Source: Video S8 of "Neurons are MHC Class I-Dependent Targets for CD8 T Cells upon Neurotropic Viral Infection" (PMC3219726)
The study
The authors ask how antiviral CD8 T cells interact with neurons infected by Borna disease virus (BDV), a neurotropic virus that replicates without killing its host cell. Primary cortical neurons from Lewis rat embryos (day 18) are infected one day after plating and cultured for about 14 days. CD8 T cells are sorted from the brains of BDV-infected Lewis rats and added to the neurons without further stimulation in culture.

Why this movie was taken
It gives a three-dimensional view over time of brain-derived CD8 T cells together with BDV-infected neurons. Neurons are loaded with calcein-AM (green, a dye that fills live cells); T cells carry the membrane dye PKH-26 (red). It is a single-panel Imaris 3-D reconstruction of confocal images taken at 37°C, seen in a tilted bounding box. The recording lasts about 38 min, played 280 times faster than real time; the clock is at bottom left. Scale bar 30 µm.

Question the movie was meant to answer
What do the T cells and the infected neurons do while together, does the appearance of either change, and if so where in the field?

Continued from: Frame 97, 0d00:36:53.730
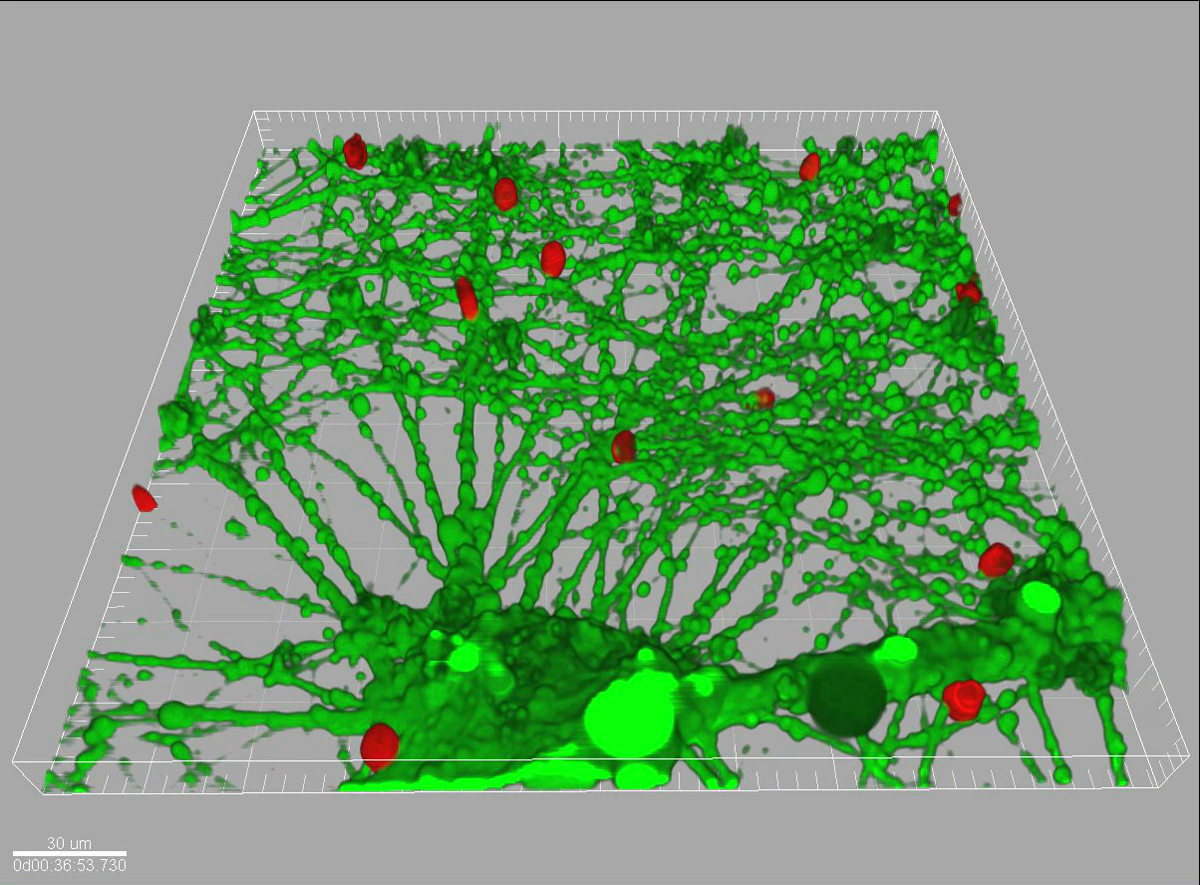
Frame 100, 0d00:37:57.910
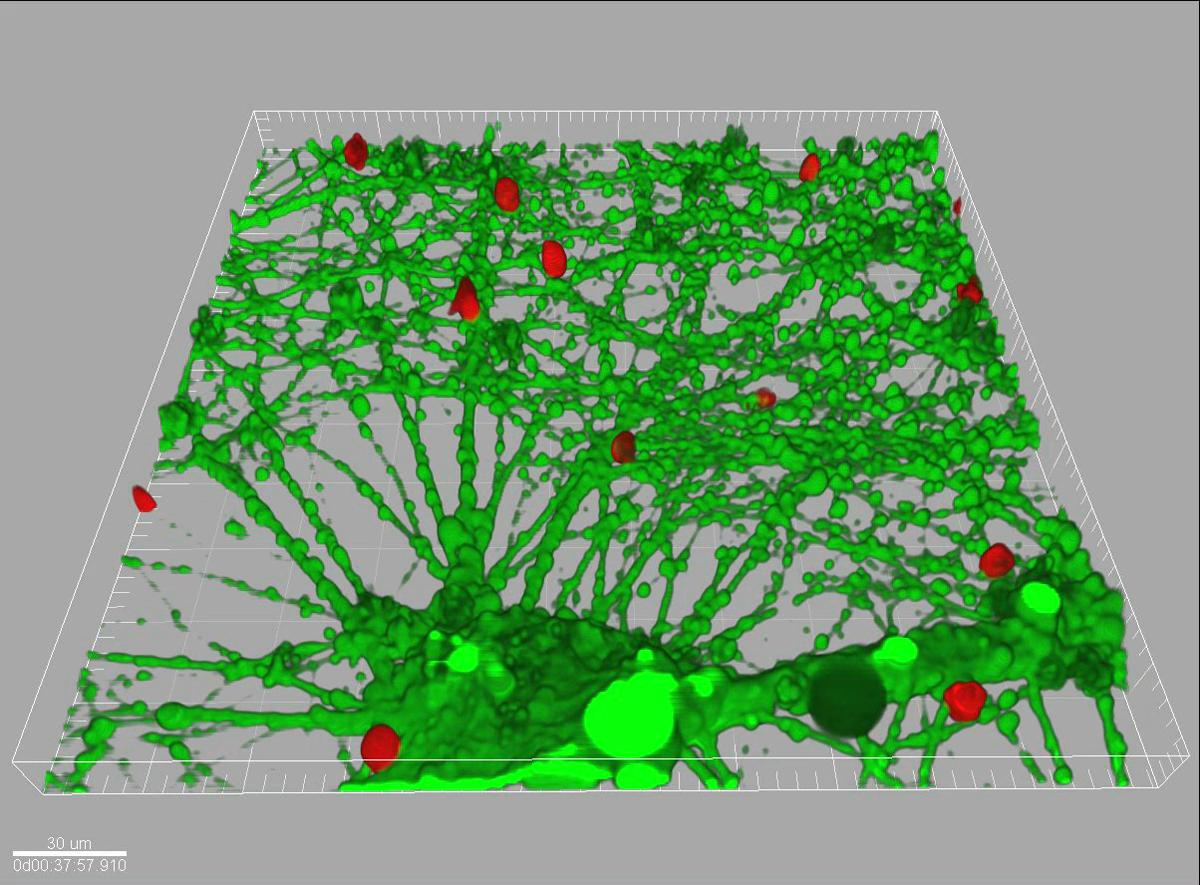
The injured cell in the cable has nearly finished losing its calcein. Its face stays very dim, round and almost unchanged over this last minute, so the dye gradient is probably close to exhausted while the cell body keeps its shape. The neighbouring cell bodies remain bright, so membrane failure has not spread to them. The T cell beneath the cable makes no further clear approach and still does not visibly touch the dim cell, leaving the cause of injury open.

The distant T cell that had stretched along a neurite bundle shortens and broadens within about half a minute, then pushes out a side branch by the end. This fits renewed actin-driven probing from an attached position. The T cell that had just appeared at the far lateral margin narrows again, probably slipping back out of the imaged volume. The other T cells stay anchored. Neurite beading persists without a clear advance, and contacted neurites show no abrupt break, so rapid contact-dependent lysis remains undemonstrated.

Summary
BDV persists in neurons without killing them, so any damage here would have to come from the immune response or the culture. CD8 T cells normally crawl until their receptor finds viral peptide on MHC class I, then stop and deliver perforin, granzymes or cytokines. Here most PKH-26-labelled T cells stayed beside neuronal cell bodies or neurites throughout the 38 min, changing shape or creeping a few micrometres. A minority crawled in short bouts, including about 10 µm between 22 and 23.5 min.

The neurons began calcein-filled with mostly smooth neurites. Thin neurites in the mid-field and distant mesh became beaded from roughly 10–16 min and increasingly thereafter; the fan behind the large cluster followed from about 21–27 min, and fine neurites beside that cluster broke into fragments after 32 min. A rounded cell body rose within the cable from about 6.5 min, its face reaching about 15 µm by 16 min and a little more by 27 min. It lost most of its calcein between 31 and 38 min while keeping its outline, which probably means its membrane became permeable. Most other cell bodies kept their dye, although bright areas on the large cluster shrank.

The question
The movie answers this partly. T cells mainly dwell and probe, shown by nearly unchanged positions at 10:41, 21:23, 32:04 and 37:57. Their shapes fluctuate, most clearly in the distant cell that is forked at 32:04. Neurons change more lastingly: neurites bead first in the mesh, then in the foreground fan (compare 0:00, 16:02 and 32:04), and one cell in the cable swells (10:41, 21:23), then loses calcein (32:04, 37:57). No labelled T cell visibly touches that cell, and beads are about as dense far from T cells as near them. This movie shows coexistence and neuronal injury, but not its cause. Its companions help: Video S6, uninfected neurons with brain-derived T cells, shows no comparable progressive beading over 65 min, whereas infected neurons in Video S7 bead across the field between about 30 and 45 min. T cells also leave longer tracks over uninfected neurons (Video S1) than over infected ones (Video S2). Infection therefore seems to matter for both arrest and beading, but none of the movies examined shows infected neurons without T cells.

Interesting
1. The cable cell swells for many minutes before losing dye, while its neighbours stay bright. This could be osmotic swelling ending in lytic permeabilisation. I am fairly confident of dye loss, less of swelling, since the cell may have risen into the volume. Imaging a deeper stack with propidium iodide, with or without perforin or pore inhibitors, would test this.

2. Neurites bead far from T cells as well as near them, and well before the cell in the cable loses its dye. A soluble mediator, calcium overload or light stress could weaken the cytoskeleton; osmotic and membrane-tension changes and microtubule loss are known to cause beading (PMC11706780). The intact uninfected network in Video S6 makes light stress alone less likely. The beading is clear, its cause unknown. Infected cultures without T cells under identical illumination, T-cell-conditioned medium, and a calcium reporter would separate these.

3. Some T cells remain anchored while others crawl, perhaps because only some meet enough viral peptide on MHC I. In other cultures most CD8 T cells also became stationary on touching neurons (PMC9960285). I am confident of the difference but unsure of the reason. T-cell calcium imaging, MHC I blockade and staining for viral antigen would test it.

